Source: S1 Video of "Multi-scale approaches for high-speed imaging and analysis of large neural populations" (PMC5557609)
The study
The authors develop computational methods that separate calcium imaging video into the shape and activity trace of each neuron (constrained non-negative matrix factorization, CNMF), and test them on data averaged down to coarser pixels.

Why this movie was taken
It illustrates the method on light-sheet data from a larval zebrafish in a fictive swimming virtual environment, expressing nuclear-localized GCaMP6f (brighter when calcium rises). The patch analysed in the paper is 96×96 pixels from a medial layer of the telencephalon (pallium), recorded at 2 Hz for 1,500 s; the movie appears to show this patch. Top row: raw data, CNMF reconstruction ("denoised"), residual. Bottom row: the data downsampled by 8×8, the reconstruction from it using previously identified neural shapes, residual. Green is fluorescence intensity; in residuals, green is positive, blue negative, black zero. White outlines presumably mark the identified neural shapes. No clock or scale bar is printed, and playback timing is not stated.

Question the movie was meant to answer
How do the reconstructions from full-resolution and coarse data compare with the recorded activity, and what is left in the residuals?

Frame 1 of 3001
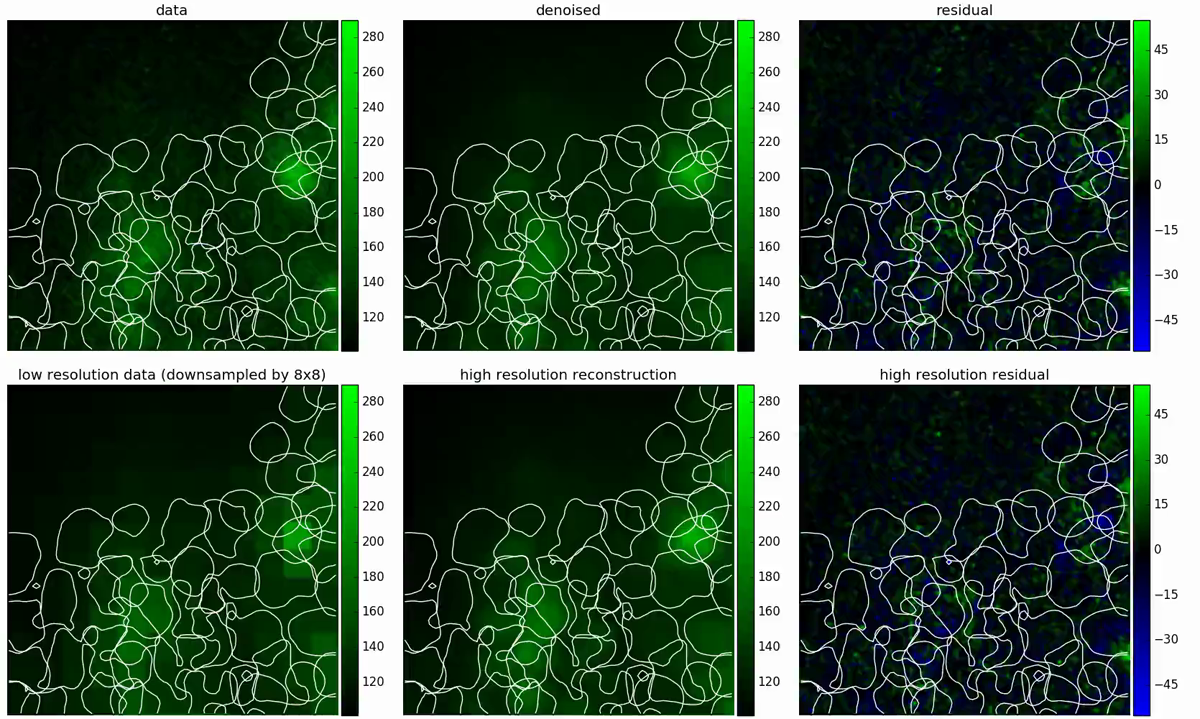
These are neurons of the larval zebrafish pallium, the dorsal telencephalon, packed so tightly that many of their fitted outlines touch or overlap. When a neuron fires, calcium enters through voltage-gated channels and spreads into the nucleus, where GCaMP6f binds it and brightens. Nuclear signals are slow: nuclear-targeted GCaMP3 in cultured neurons took 1–2 s to reach half its peak and about 2 s to lose half of it (PMC4244806). Sampling at 2 Hz can therefore follow bursts of firing but not single spikes. Because the indicator sits in nuclei, axons and dendrites contribute little; the dark, unoutlined region probably holds neuropil or lies outside the tissue.

The experiment asks whether each neuron's activity can still be recovered once 8×8 averaging blends neighbouring nuclei, given shapes learned beforehand.

At this moment the population is uneven: one neuron in an overlapping group near the patch edge is brightest, a central cluster glows moderately, and most others are dim. A single frame cannot separate recent firing from high resting calcium or strong indicator expression. Both reconstructions place signal in the same cells. The residuals are mostly fine speckle, except for a positive spot at the patch edge, perhaps a cell poorly captured by the model, and a negative patch beside the brightest neuron, where the model assigns too much fluorescence, more clearly from coarse data.

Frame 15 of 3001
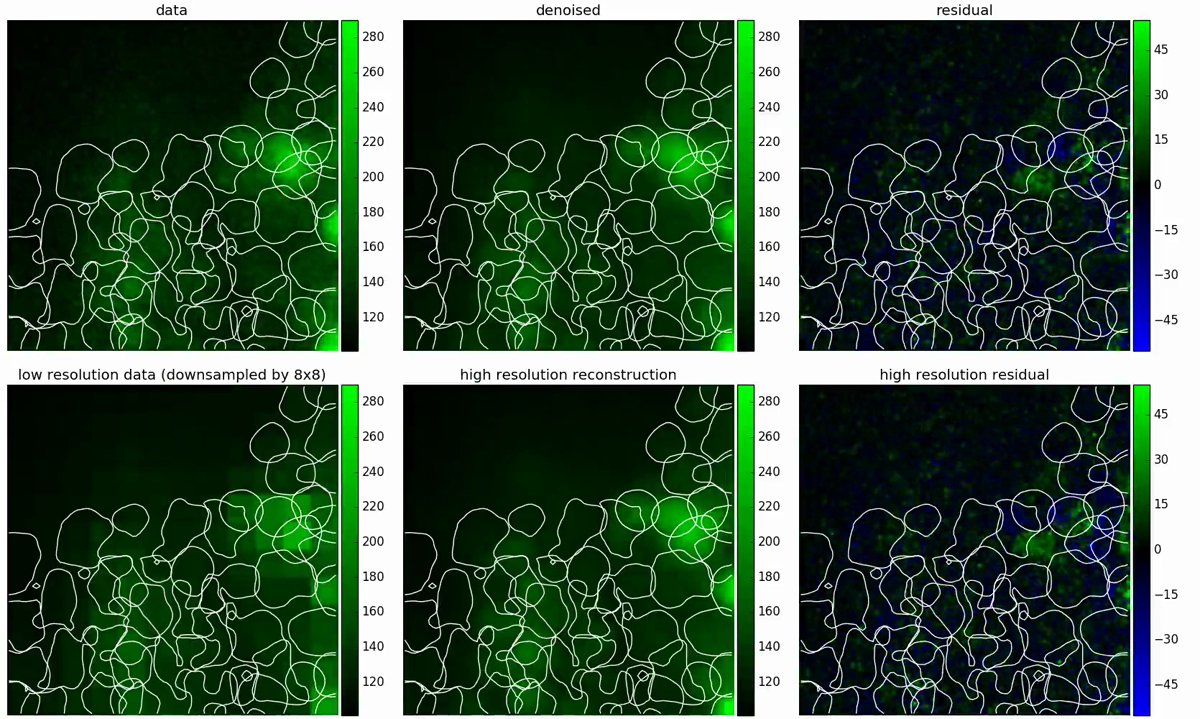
Different neurons are now active. If each movie frame is one 2 Hz sample, as the total count suggests, this took about 7 s. The large neuron in the central cluster dims early, so part of its glow was probably calcium being cleared after earlier firing rather than strong expression alone; the smaller neuron below it stays moderately bright. The bright neuron near the patch edge stays high while the neuron overlapping it brightens, with a weaker rise in the next one along. At least two cells at the patch edge also brighten strongly. Their near-simultaneous rise may reflect shared input, though scattered light could exaggerate co-activity between touching nuclei.

Both reconstructions recover these new responses. Both residuals gain a positive patch beside the active group, perhaps an unmodelled or out-of-plane cell. Negative residual in the overlapping neurons is stronger from coarse data, where their blended signals are harder to divide.

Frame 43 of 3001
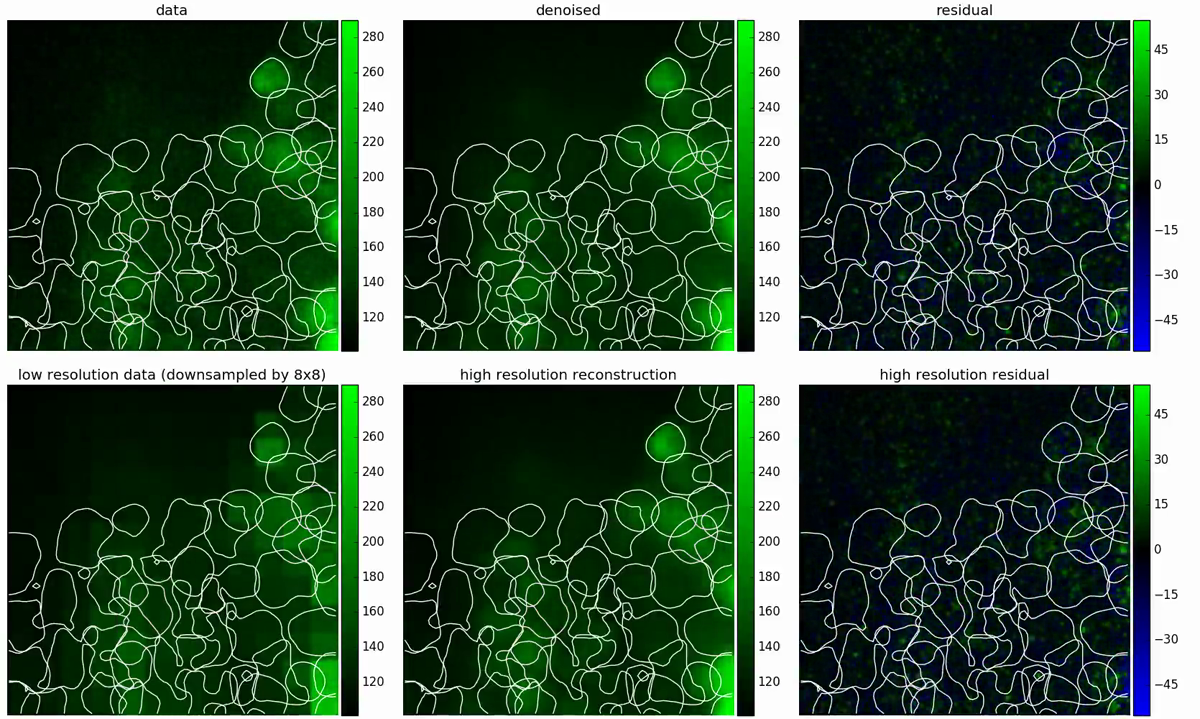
Activity passes between neurons of the edge group while an isolated neuron comes on. The bright overlapping neurons dim by about half within 5 s (at 2 Hz), while the one nearest the patch edge flares briefly and fades, so touching cells follow different time courses and are not simply mirroring scattered light. The first pair then brightens again, together, at the end of the interval, which needs renewed firing and hints at an input they share. The isolated neuron farther along the margin, dark at first, brightens steadily over the whole 14 s. That slow climb suggests repeated or sustained firing, with calcium entering faster than it is removed, rather than one burst. Both neurons of the corner pair also brighten, the outermost most strongly, and another cell on the edge between them and the overlapping group stays bright. The large central neuron settles to a low level and the lower one barely changes, so its remaining glow is probably resting calcium or strong expression.

Both reconstructions recover the isolated neuron although the coarse data show it as only a few blocks, helped by its lack of overlap. The positive residual beside the earlier group shrinks too, consistent with a co-active unmodelled cell or scattered light from that group.

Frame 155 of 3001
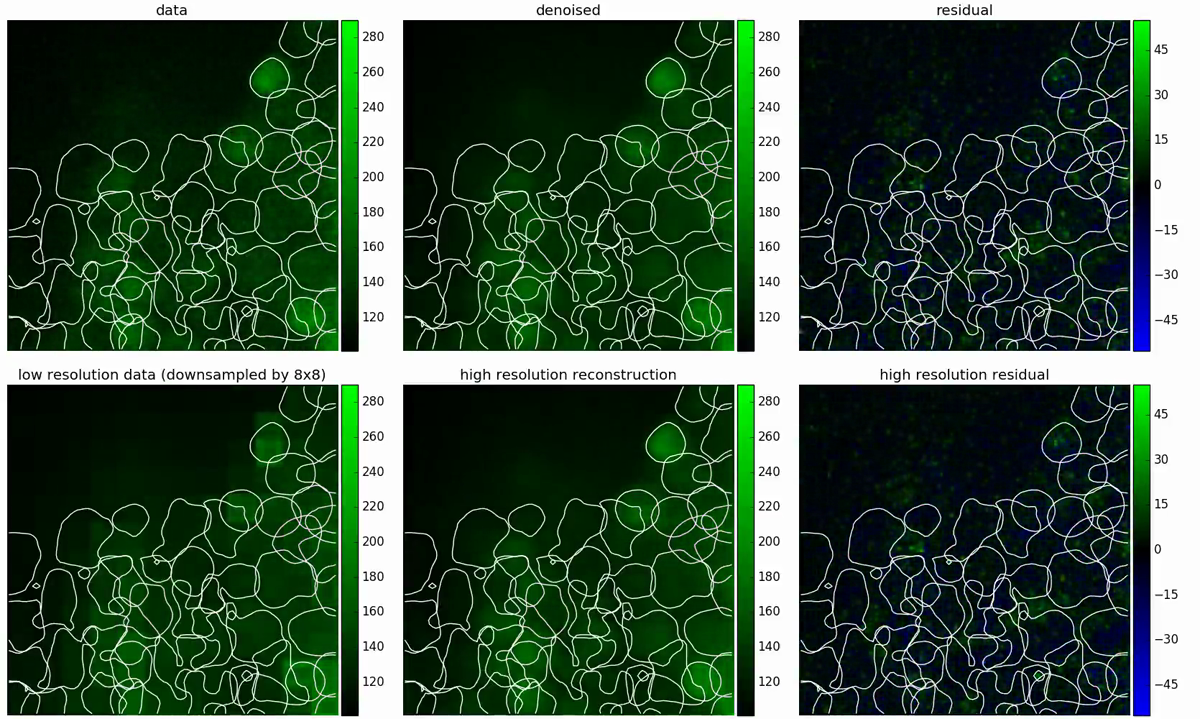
The edge neurons fire together again and then gradually quieten. About 15–18 s into this interval (at 2 Hz), several neurons along the patch edge peak at once, including the corner pair and two cells of the earlier overlapping group. Calcium falls at different rates afterwards: the overlapping cells lose much of their glow within 10 s, while the outermost corner neuron declines over some 40 s and another edge cell returns in shrinking bouts, so firing probably tapers rather than stopping at once. Recurrence across cells that do not all touch makes shared input more likely than scattered light alone, though the stimulus and swimming record are not shown.

The isolated neuron follows its own course, brightening and dimming several times, with peaks roughly 10–20 s apart that do not track the edge group. It probably gets different input, and its reversibility shows that its glow is calcium rather than expression. The neuron inside the corner pair also brightens and fades, then returns more strongly than before, ending the interval bright while its outer neighbour dims. The central cluster stays nearly constant.

With most of the edge group quiet, both residuals are mostly speckle, and the coarse reconstruction closely matches the full-resolution one. This fits the idea that its larger errors came from dividing strong signals between overlapping active cells.

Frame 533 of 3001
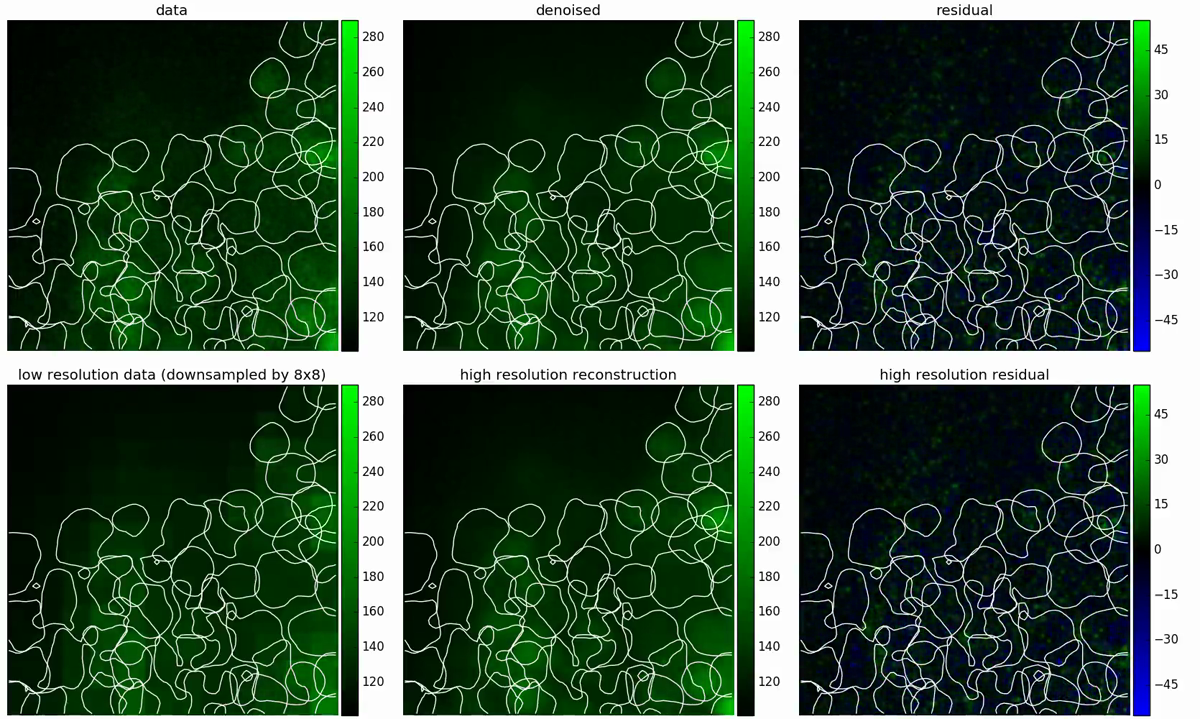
The neuron inside the corner pair fires in a series of strong bouts. It peaks about 10 s into this interval (at 2 Hz), stays bright to about 30 s, falls, returns weakly near 64 s, and peaks near 94 s at the display ceiling, its strongest response so far. It then loses most of that glow within about 6 s between 100 and 106 s, and fires once more near 172 s. Such returns suggest separate bouts, with calcium cleared between them. The first bout coincides with strong glow in a cell of the overlapping group, and the isolated neuron is bright too; later the isolated neuron keeps its own irregular rhythm while slowly weakening, so the two show neither alternation nor a fixed pairing.

The large neuron of the central cluster also bursts, near 67 s, and clears within about 10 s, while the lower one keeps its glow. A cell just inside the corner pair becomes repeatedly active from about 30 s onward.

By the end, a cell in the overlapping edge group brightens with the outermost corner cell, while the inner corner neuron is low. Edge cells therefore do not always fire as one unit.

At the corner neuron's strongest peak, positive and negative residuals ring it to a similar degree at both resolutions, so its fitted shape is probably imperfect. The later edge response leaves mostly speckle, so overlap alone does not guarantee a large error.

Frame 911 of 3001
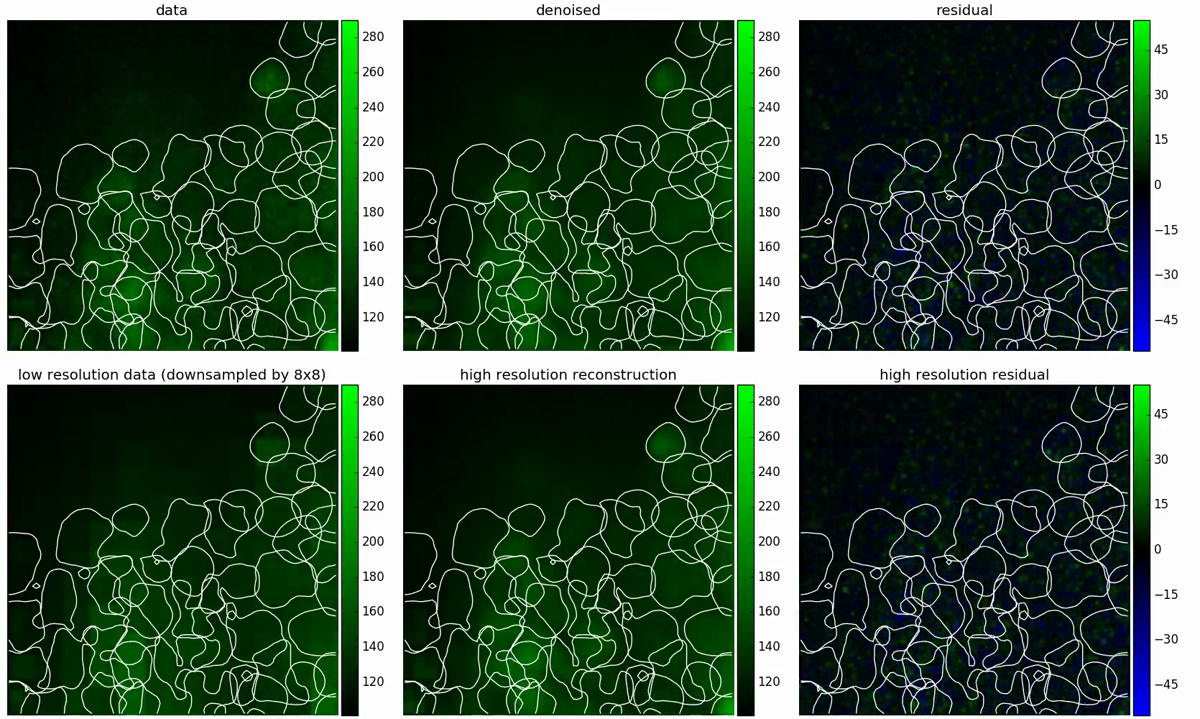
The edge and corner cells keep firing in weakening bouts rather than falling silent. One neuron of the overlapping group peaks strongly about 28 s into this interval (at 2 Hz), clears within some 6–9 s, then returns near 46 s and again, more weakly, near 73 s and 145 s. The outermost corner neuron brightens with several of these bouts, although the two do not touch, which favours shared drive. The inner corner neuron gives one last bout near 10 s and then fades, so its drive seems lost or subthreshold.

The isolated neuron is mostly low but brightens near 75–80 s, more strongly than its modest glow at the end. A cell beside it is active near 118 and 169 s. The large neuron of the central cluster has a small bout near 121 s, while the lower one holds its glow. Activity is thus spread over small, separate events in different cells, as expected of several independent inputs.

During the strong edge burst, both residuals show local errors around the active cells; afterward they return mostly to speckle. Both reconstructions recover the isolated neuron's responses, including from its few coarse blocks.

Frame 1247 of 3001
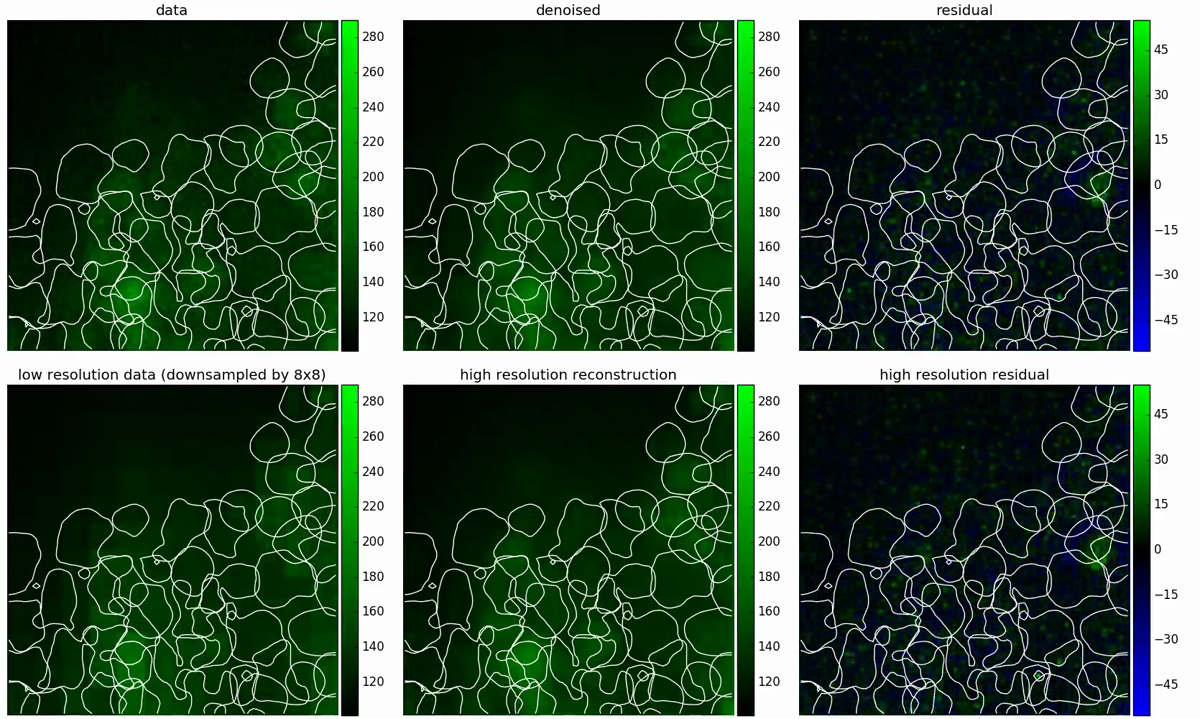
The population stays sparse, with brief events in different places. About 13 s into this interval (at 2 Hz), fluorescence rises around the inner neuron that lies between the central cluster and the tissue margin, and fades over some 25–30 s. Its centre is offset from that outline, and both residuals pair positive with negative patches there, so the source is probably an overlapping cell that the model lacks, or one slightly out of plane. The isolated neuron's earlier glow fades, with only a faint rise near 100 s. One neuron of the overlapping edge group brightens modestly near 82 s, and another edge cell near 115 s. The outermost corner cell also loses its glow by the end, and the lower central neuron is nearly steady.

Near 163 s the same overlapping neuron gives a clearer burst, already fading at the last sample, while the isolated neuron does not join in. This again suggests drive to the edge cells that does not reach it.

At the end, both residuals show a positive patch against a negative one within the overlapping group: fluorescence is concentrated in one part of the overlap, but the models spread it across neighbouring shapes. Because full-resolution data give the same error, the fitted shapes are probably at fault, perhaps missing or merging a cell, or tissue shifted slightly. Coarse sampling alone cannot explain it.

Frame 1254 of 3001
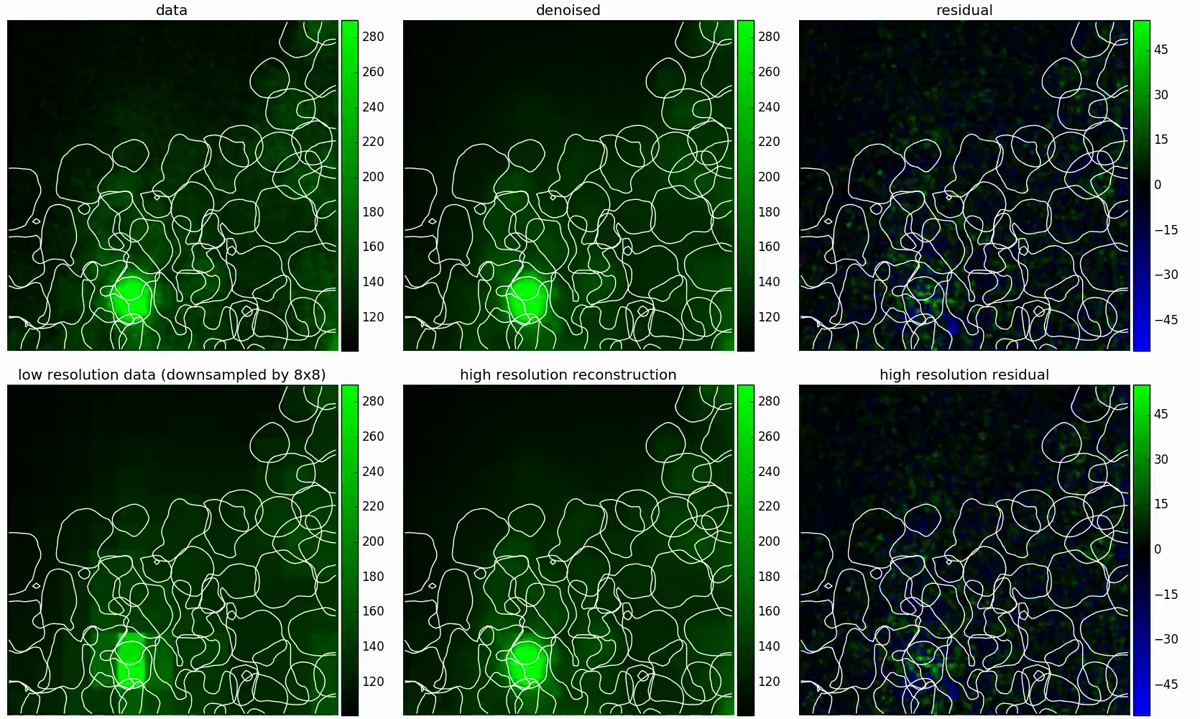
A neuron in the central cluster, steady in the recent samples, now fires hard. Within about 3.5 s (at 2 Hz) its nucleus goes from moderately bright to the top of the display range, so the true peak may be higher. So fast and large a rise fits a strong burst, with calcium entering much faster than it is cleared. The cluster's steady glow was therefore not the mark of a permanently silent or saturated cell; strong expression or raised resting calcium may still explain its baseline. Its neighbours change little, so this looks like one cell's drive rather than a population event.

The edge group's modest response fades meanwhile, and its paired residual disappears. That error depended on activity, which favours imperfect shapes over a lasting tissue shift.

The coarse data show the burst as a few blocks, yet the learned shape restores a rounded nucleus. Both residuals keep small positive and negative patches there, minor beside the response itself.

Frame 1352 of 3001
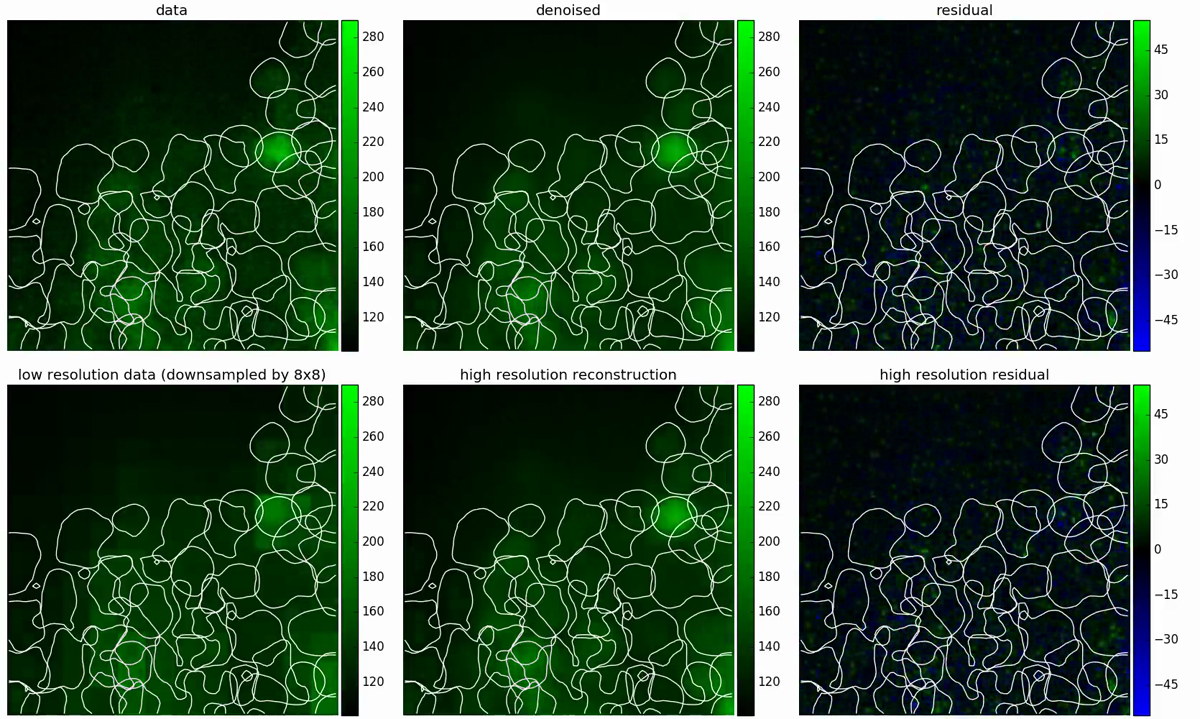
The central neuron's burst ends, and activity shifts to one cell of the overlapping edge group. Within 8 s (at 2 Hz) the central nucleus loses roughly four fifths of its visible rise, then returns to its earlier moderate glow over some 15 s more, with no second burst. Most calcium was therefore cleared within seconds once firing stopped, leaving the baseline that probably reflects expression or resting calcium.

The edge neuron fires in separate bouts. It is bright near 10 s, loses most of that glow by about 25 s, peaks near 37 s, dims by 45 s and is bright again at the end. Since calcium falls within seconds each time, every return needs renewed firing, not lingering calcium. The cells overlapping it respond much less, so input to this group is not always shared equally. Cells at the patch edge near the corner also brighten modestly at the end.

Both reconstructions place the response in one rounded nucleus with little residual. Small residuals at the patch edge are similar at both resolutions.

